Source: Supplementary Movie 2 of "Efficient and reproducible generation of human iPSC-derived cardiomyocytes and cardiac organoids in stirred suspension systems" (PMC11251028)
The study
HiPSCs aggregate into embryoid bodies (EBs) in a stirred bioreactor and are directed towards cardiomyocytes with small molecules: the Wnt activator CHIR99021 (7 µM, 24 h), a 24 h gap, then the Wnt inhibitor IWR-1 (5 µM, 48 h). The authors compare these cells with cardiomyocytes differentiated in adherent monolayers.

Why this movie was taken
It shows the bioreactor product at differentiation day 15 and is paired with a movie of monolayer cells at the same day, for comparing spontaneous activity. The line is probably the control WTC-Cas9 (from WTC-11, male), but the caption does not say. The view is a single greyscale panel that appears to be transmitted light, with no fluorescent marker; the rounded bodies are EBs. No electrical pacing or drug is mentioned. The frame interval and total duration are not stated. Scale bar 250 µm.

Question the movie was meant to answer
Do the EBs show any spontaneous movement at day 15, and if so, where, how often, how regularly, and does it differ between EBs?

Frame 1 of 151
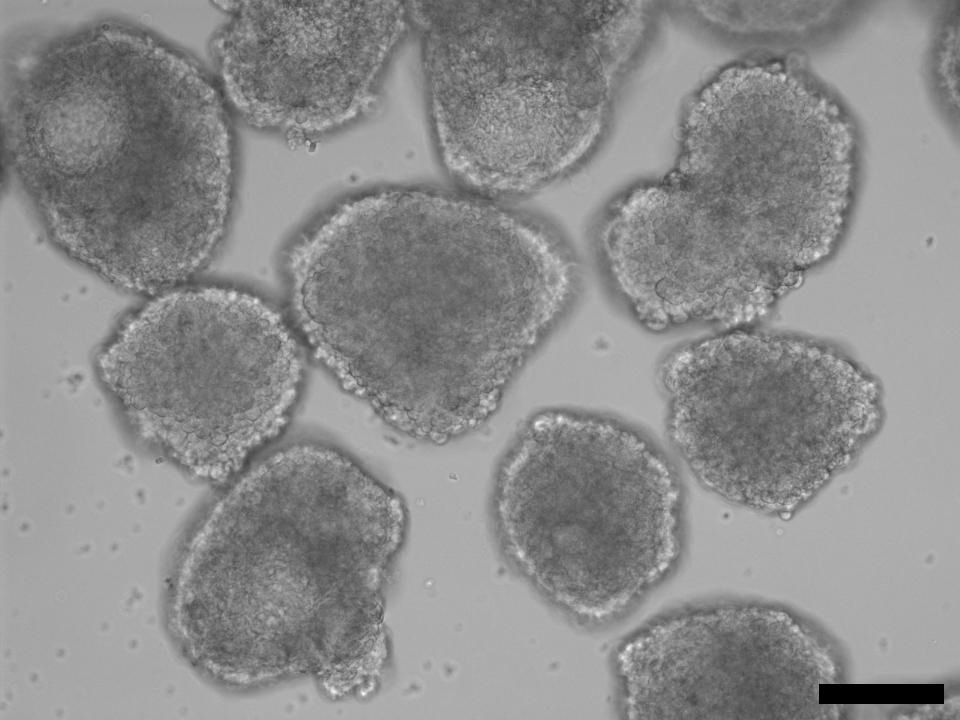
Each embryoid body (EB) is a compact aggregate, here roughly 350 to 600 µm across and so probably containing tens of thousands of cells, that was steered first into mesoderm by Wnt activation and then towards the cardiac fate by Wnt inhibition. In other work, hiPSC cardiomyocytes are often depolarised and spontaneously active, largely because they lack inward-rectifier current (PMC10751953), so they can fire without a pacing stimulus. Calcium entry then triggers sarcoplasmic reticulum release and sarcomere shortening, while gap junctions spread the impulse so an aggregate can contract as one. The movie tests whether these EBs do this, and whether each keeps its own rhythm.

The EBs look intact and cohesive, with closely packed, rounded cells along their margins and dense interiors that scatter light. Little loose material surrounds them, which argues against widespread disintegration. The indented, two-lobed EB probably arose by fusion of two aggregates, and the paler round zones in a few others may be fluid-filled cavities or thinner tissue. Several neighbours touch or nearly touch, so one could push another, and shared motion alone would not prove electrical coupling. Without a marker, cardiac identity is not visible, and one still frame cannot separate a resting EB from a contracted one.

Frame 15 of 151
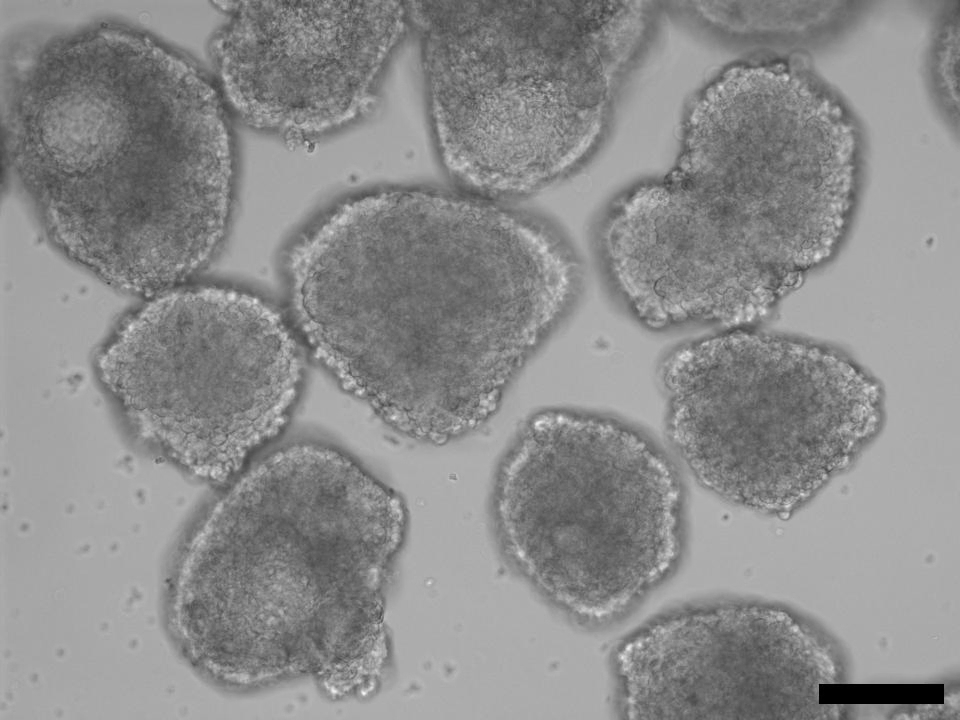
Several EBs are already beating, and the two-lobed EB joins them at the end of this interval. The EB touching it from below relaxes over the first three frames, the EB with the round pale zone recoils by about frame 7, and the rounded EB touching the side-lobed one settles by about frame 12. These three were therefore caught in mid-contraction. The smaller EB at the upper edge shortens from about frame 4 and recovers by about frame 13. Their different timings suggest that each follows its own pacemaker cells.

At frames 14 and 15 both lobes of the two-lobed EB move almost at once: the far end of the larger lobe swings about 7 µm sideways and the smaller lobe draws inward by about 4 µm. Movement of a whole aggregate within one or two frames fits an impulse spreading quickly through coupled cardiomyocytes, which probably depolarise, raise calcium and shorten, although none of these is visible. Loose debris stays put, so stage drift is not the cause. The central, side-lobed and small separate EBs remain at rest, which at this stage could be a pause or inactivity.

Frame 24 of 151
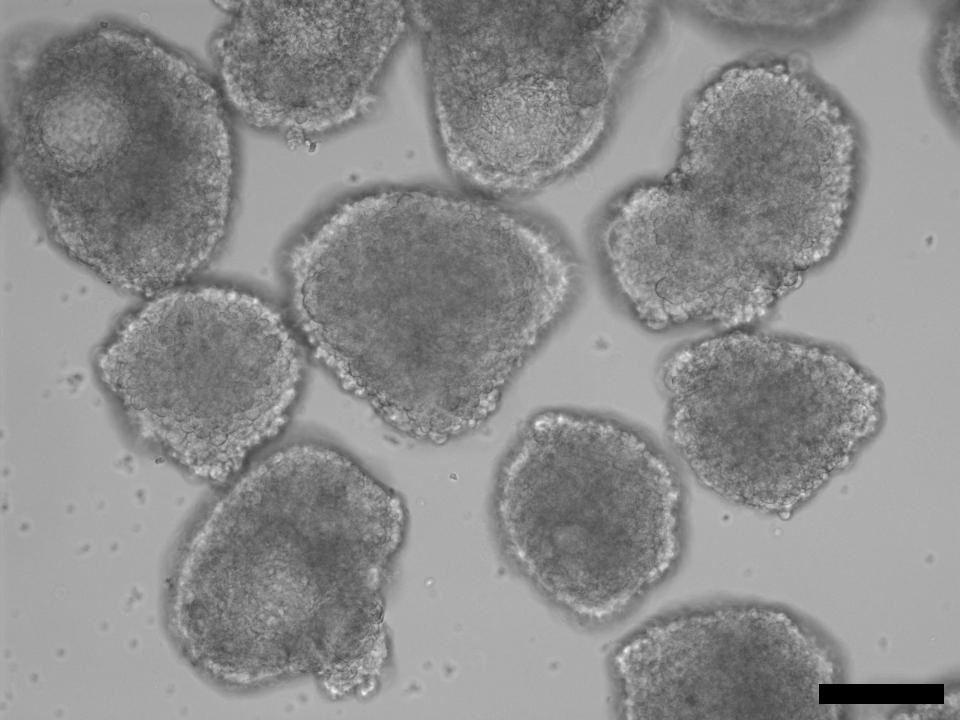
The two-lobed EB stays contracted for several frames and then starts to relax, but it is not yet back to rest. It holds its shortened shape to about frame 21. By frame 24 most of the smaller lobe's displacement has recovered, while the far end of the larger lobe is still more than 4 µm from rest. In cardiomyocytes generally, relaxation follows as SERCA pumps calcium back into the sarcoplasmic reticulum and the sodium-calcium exchanger expels it; the stretched tissue then recoils. The EB touching it from below turns by about a degree at the same time with almost no change in its own shape, so here it is probably being tugged.

From frame 19 the large EB at the upper edge swings several micrometres toward the two-lobed side, in the same frame in which the out-of-focus EB beside it contracts abruptly. One is probably pulling the other, though their tissue beyond the field cannot be seen. From frame 22 the EB cut by the lower edge also contracts, its visible surface moving inward. Three EBs starting eight and three frames apart suggests separate pacemaking. The central, side-lobed and small separate EBs stay at rest.

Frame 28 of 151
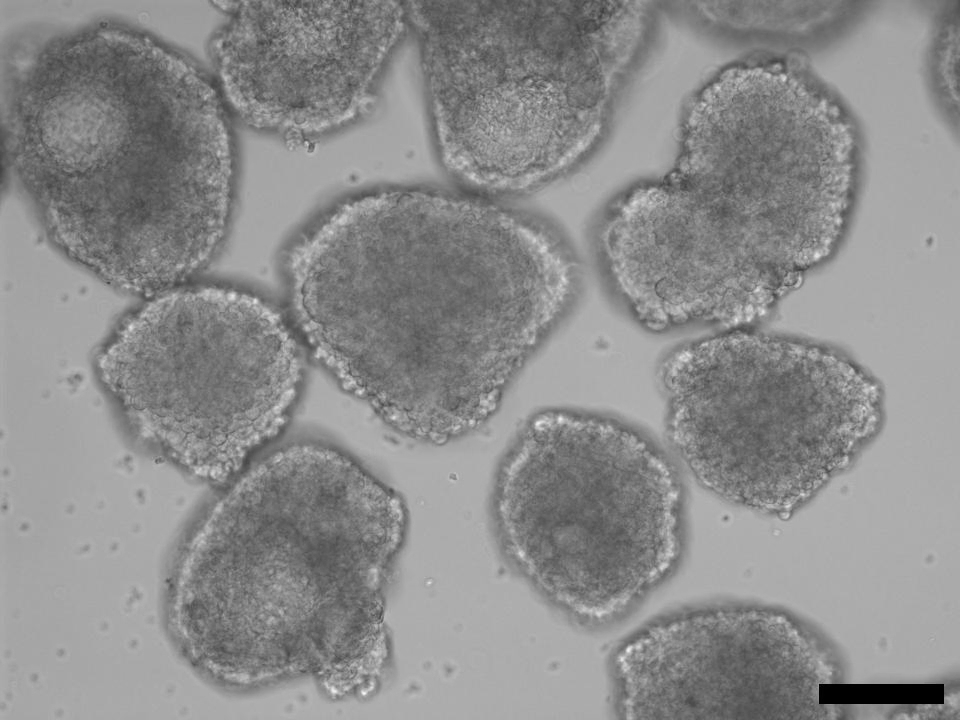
The large EB at the upper edge is recoiling. The side facing the two-lobed EB, displaced since frame 19, moves back by about 4 to 8 µm between frames 24 and 28, and the out-of-focus EB beside it returns together with it. This is therefore the relaxation phase of an earlier pull rather than the start of a contraction. The large EB does not stop at its starting outline: by frame 28 its pale zone and lower margin are deforming in a new pattern, which may be a contraction of its own tissue beginning just as the pull ends.

The EB cut by the lower edge is deep in contraction by frame 28, with its visible surface several micrometres inward and its tissue shortening, not just shifting. Cardiomyocytes throughout it are probably firing together. The two-lobed EB is nearly back at rest, about 14 frames after it began, which confirms that its movement at frame 14 was a brief, reversible contraction. The central and small separate EBs do not follow their moving neighbours, so neither stage drift nor fluid flow explains these displacements.

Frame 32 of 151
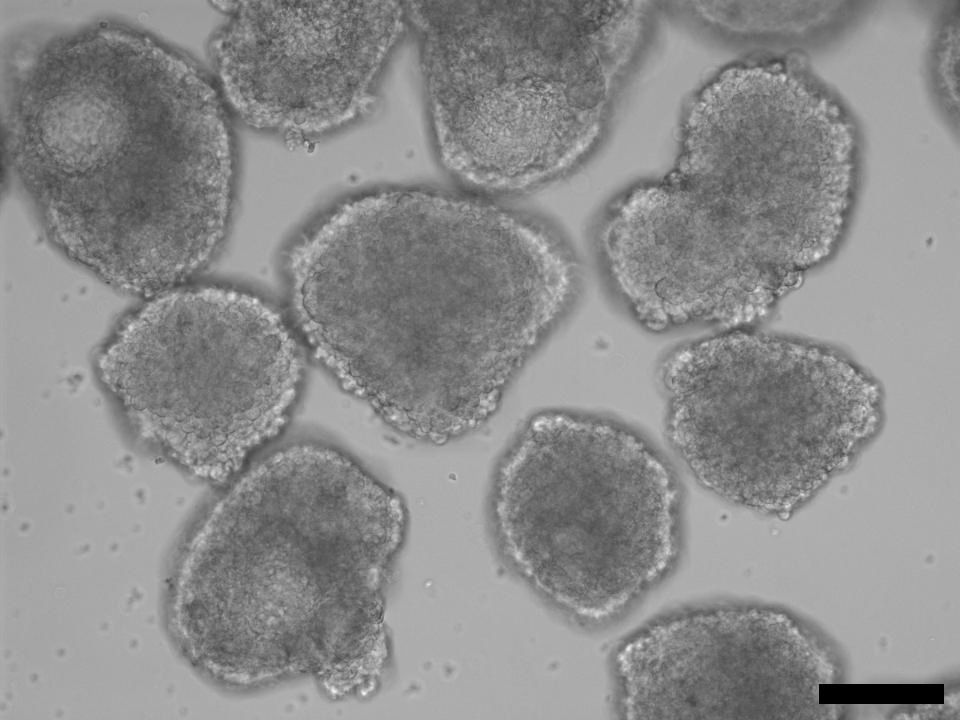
The small, separate EB below the central one begins to contract at about frame 29. Both flanks shift away from the two-lobed EB's lower neighbour, by about 4 µm at frame 32 and still increasing, and its pale internal spot fades, so tissue there has moved in depth too. The whole aggregate therefore rocks as it contracts. An off-centre pull by a patch of cardiomyocytes would do this in an EB that nothing anchors, although a roll is not excluded until the movement reverses. No EB touches it, so direct pushing or gap-junction spread is unlikely.

The EB cut by the lower edge reaches its greatest shortening near frames 29 and 30, with its surface 7 to 8 µm inward, and starts to recoil. The large EB at the upper edge shows a second, different deformation, centred on its pale zone and lower margin, while the out-of-focus EB beside it keeps relaxing. That separation suggests that the large EB contains contractile tissue of its own as well as being pulled. The two-lobed and central EBs stay at rest.

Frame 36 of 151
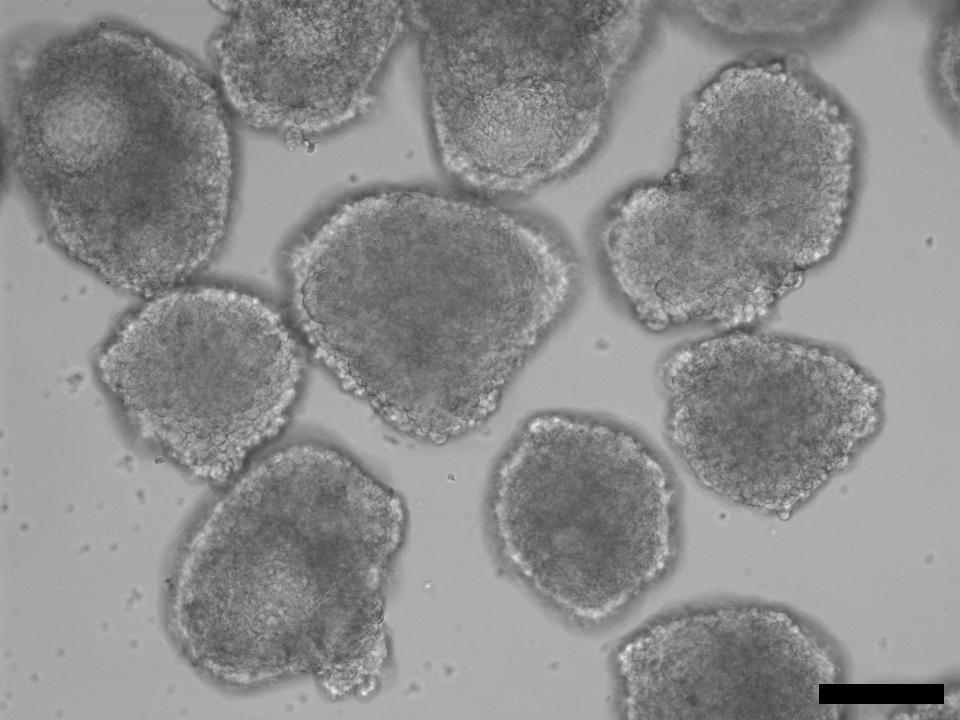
The small, separate EB below the central one is still contracting. Its flanks move steadily further from the two-lobed EB's lower neighbour, from about 4 µm at frame 32 to about 9 µm at frame 36, and its internal texture is increasingly distorted. The pale spot is faintest near frame 33 and clearer again by frame 36, but the displacement is still growing, so the spot marks rocking of tissue through depth rather than relaxation. Its rise is slow compared with the two-lobed EB, which moved within two frames. Slower recruitment of cardiomyocytes, or a free aggregate that takes time to roll under an off-centre pull, would both explain this.

Loose particles near it drift the same way by a few micrometres, probably carried by the fluid it displaces, while debris farther off is still. The EB cut by the lower edge is almost back at rest by about frame 34, and the large EB at the upper edge also settles. Their recoil confirms brief, reversible movements in both. The two-lobed and central EBs remain quiet.

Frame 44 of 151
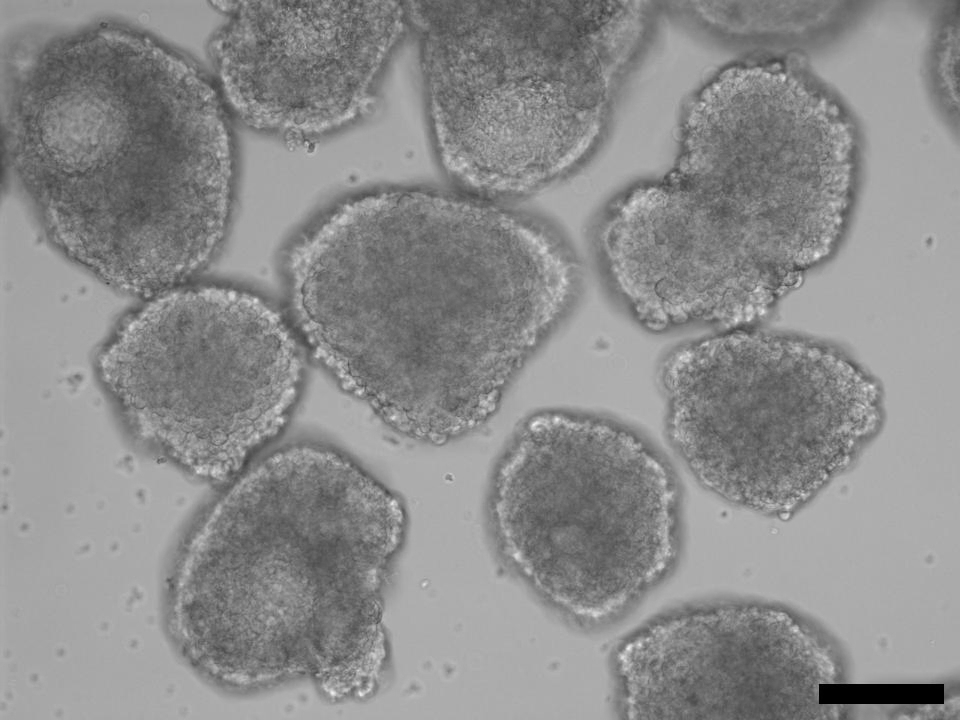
Three more EBs contract within a few frames. The side-lobed EB starts at about frame 38, and the shoulder, side lobe and opposite flank all shift by 2 to 4 µm. At the same frame the EB touching the two-lobed one from below starts to deform, with its tapered tip drawn inward. The two-lobed EB is at rest throughout, so this is the lower EB's own contraction and not a tug. At about frame 41 the rounded EB touching the side-lobed one contracts weakly, by 1 to 2 µm. Its start three frames later could reflect spread across the contact or separate pacemaking; one event cannot tell.

The small separate EB reaches its greatest displacement, nearly 12 µm, at about frame 39, and then moves back to about 7 µm by frame 44. This reversal makes a passive roll unlikely and supports a slow contraction followed by relaxation and rocking back. Loose particles near it follow, as expected if the moving EB drags fluid. The two-lobed and central EBs stay at rest. Contractions in separated EBs at different frames again point to independent pacemaker cells.

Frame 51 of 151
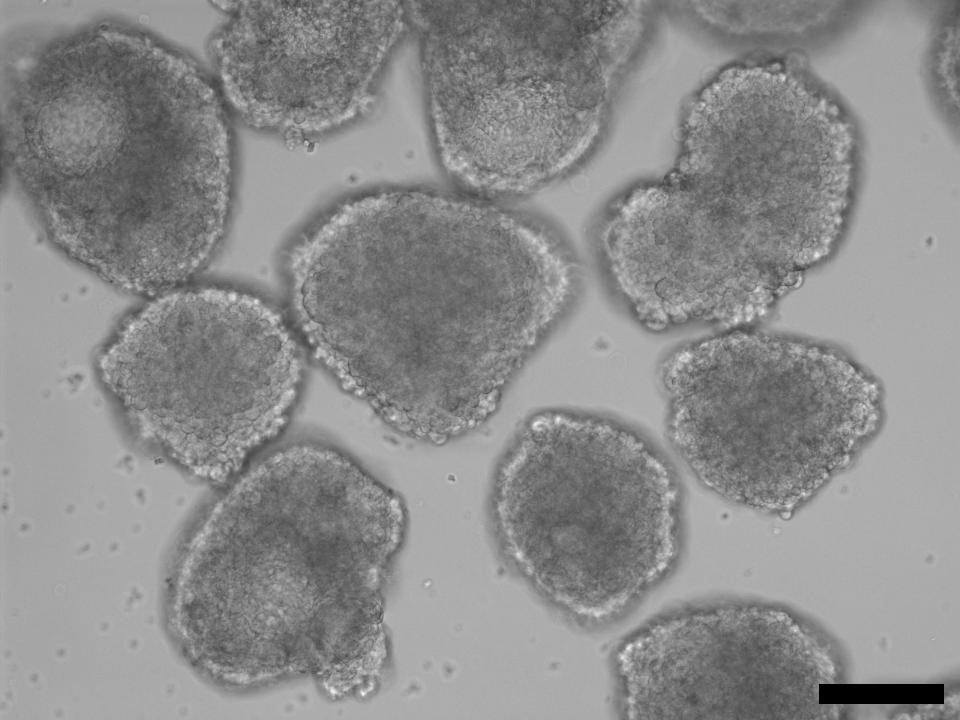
The side-lobed EB relaxes from the contraction that began near frame 38. Its shoulder and lobe move back between about frames 45 and 48, and the EB then rests, so the movement is a full contract-and-recoil cycle. The EB touching the two-lobed one from below is most distorted near frame 45 and recoils by frame 48, and the rounded EB beside the side-lobed one settles by about frame 51. Calcium removal and elastic recoil probably restore all three. Each stays contracted for about ten frames.

From frame 49 the EB with the round pale zone contracts. Its interior twists and shortens by several micrometres, and its pale zone shifts with the tissue around it. This EB was relaxing when the movie began, so its cardiomyocytes are now firing again. The small separate EB keeps drifting back, to about 3 µm from its starting position, in step with the loose particles near it. The two-lobed and central EBs stay at rest. Activity is therefore passing through different EBs at different times, which a stage movement or a common flow would not produce.

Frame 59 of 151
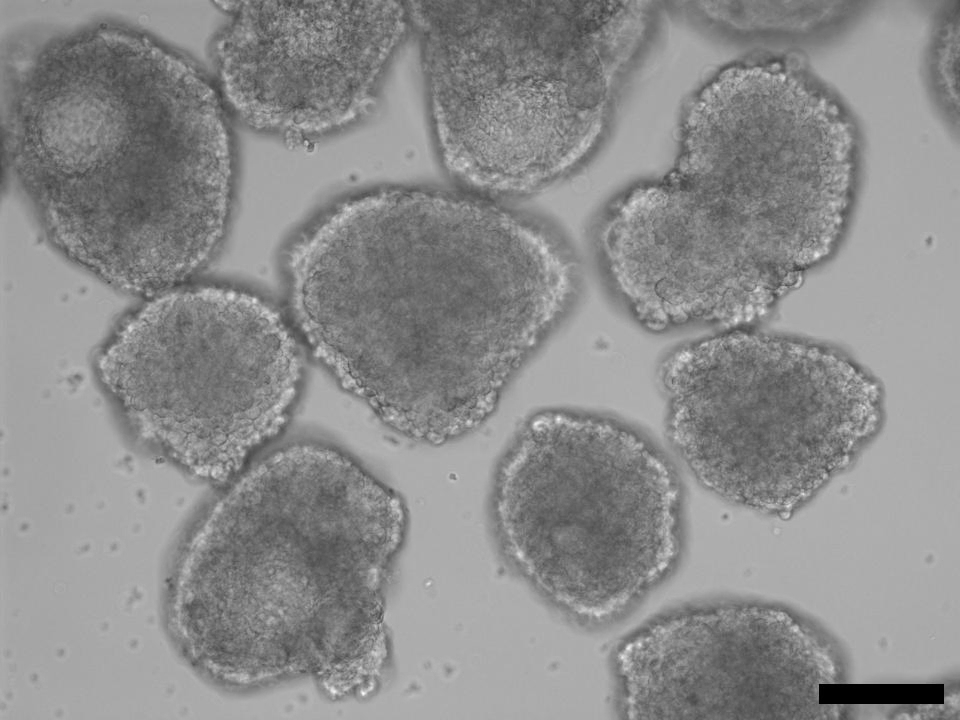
The central EB contracts for the first time. From frame 56 its tapered tip and interior shift in opposite directions by 2 to 4 µm, while much of its broad upper margin moves about 1 µm. The tissue therefore deforms internally with little change of outline, as expected if cardiomyocytes near the tip shorten and a compliant remainder absorbs much of the pull. Its abrupt onset after a long rest makes it more than a focus change.

The EB with the round pale zone holds its contraction to about frame 57 and recoils over the next two or three frames. The smaller EB touching it at the upper edge shortens from about frame 57, some eight frames later than its neighbour began. At frame 59 the out-of-focus EB at the upper edge contracts abruptly again, and the large EB beside it swings with it in the same direction as at frame 19. The repeat, about 40 frames later, favours a recurring beat transmitted as a pull. The two-lobed, small separate and side-lobed EBs have not started a second beat, so intervals differ between EBs.

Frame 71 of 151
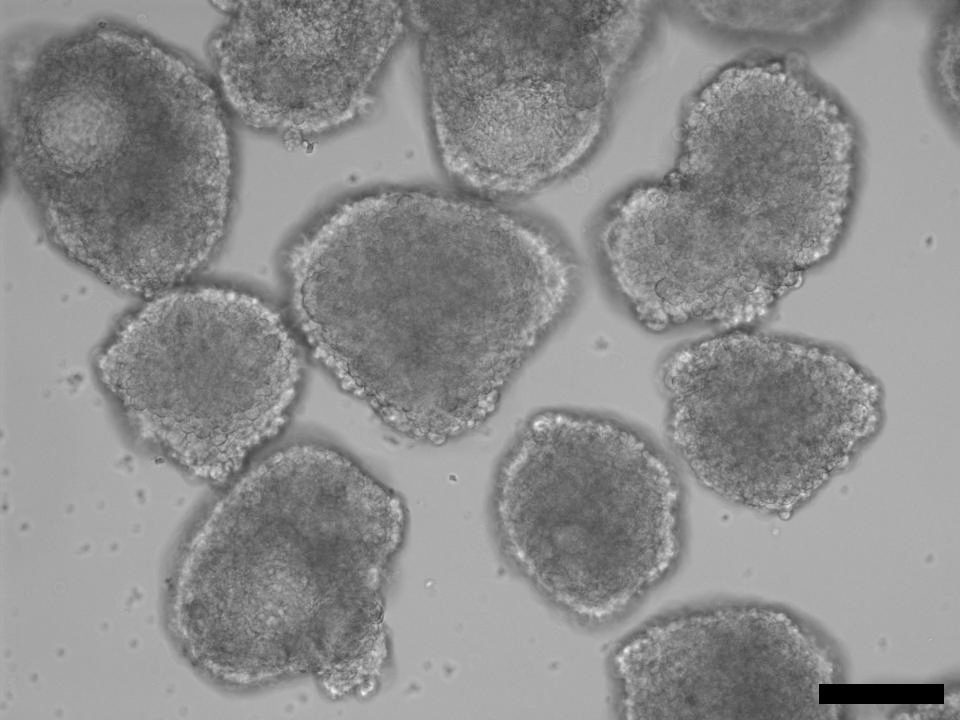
The central EB, the out-of-focus EB and the large EB beside it relax almost together. The large EB swings back from about frame 65 to frame 68, in step with its out-of-focus neighbour, and the central EB's tip and interior return by about frame 67. Each had stayed deformed for roughly ten frames, and the recoil confirms that these were reversible contractions or pulls. The smaller EB at the upper edge also returns by about frame 66. The large EB then creeps on by a micrometre or two, away from the two-lobed EB, probably settling because nothing anchors it.

At about frame 69 the EB cut by the lower edge starts a second contraction, its visible surface moving inward as before, about 47 frames after the first. Its nearby small separate EB shows no response, so this beat does not drive that one by pushing fluid. The two-lobed EB remains at rest more than 50 frames after its contraction, with no smaller movement in between that would suggest a weak beat. Pacemaker cells in different EBs are therefore reaching threshold at quite different rates.

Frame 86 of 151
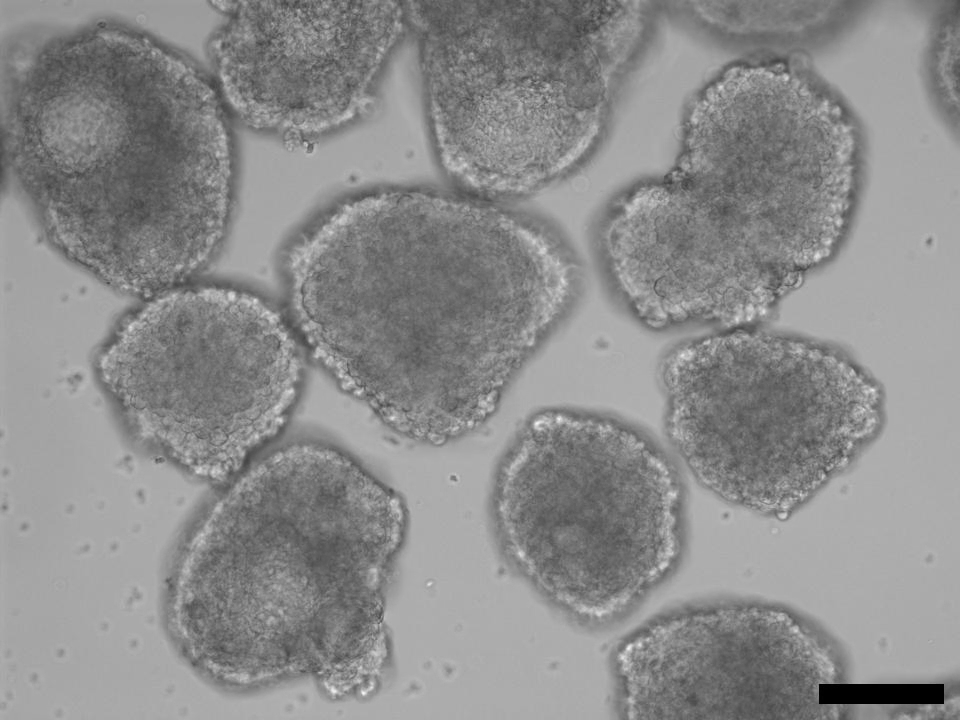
Four EBs are active in turn. The EB cut by the lower edge is most contracted at about frame 77, its surface 7 to 8 µm inward, and recoils by about frame 81; this second beat matches the first in size and shape. At frame 80 or 81 the rounded EB touching the side-lobed one contracts weakly again, about 40 frames after its previous start. At frame 83 the EB below the two-lobed one begins its next contraction, 45 frames after the last.

At about frame 85 the two-lobed EB contracts a second time. The far end of its larger lobe again swings nearly 7 µm and the smaller lobe is drawn inward, so the same tissue is firing again, about 70 frames after the first time. The lower neighbour started slightly before it, and also turns with it once it moves, so here a contraction of its own and a passive tug overlap. The earlier beat of this neighbour at frame 38, when the two-lobed EB was still, argues against tight electrical coupling between them. The central and small separate EBs stay at rest.

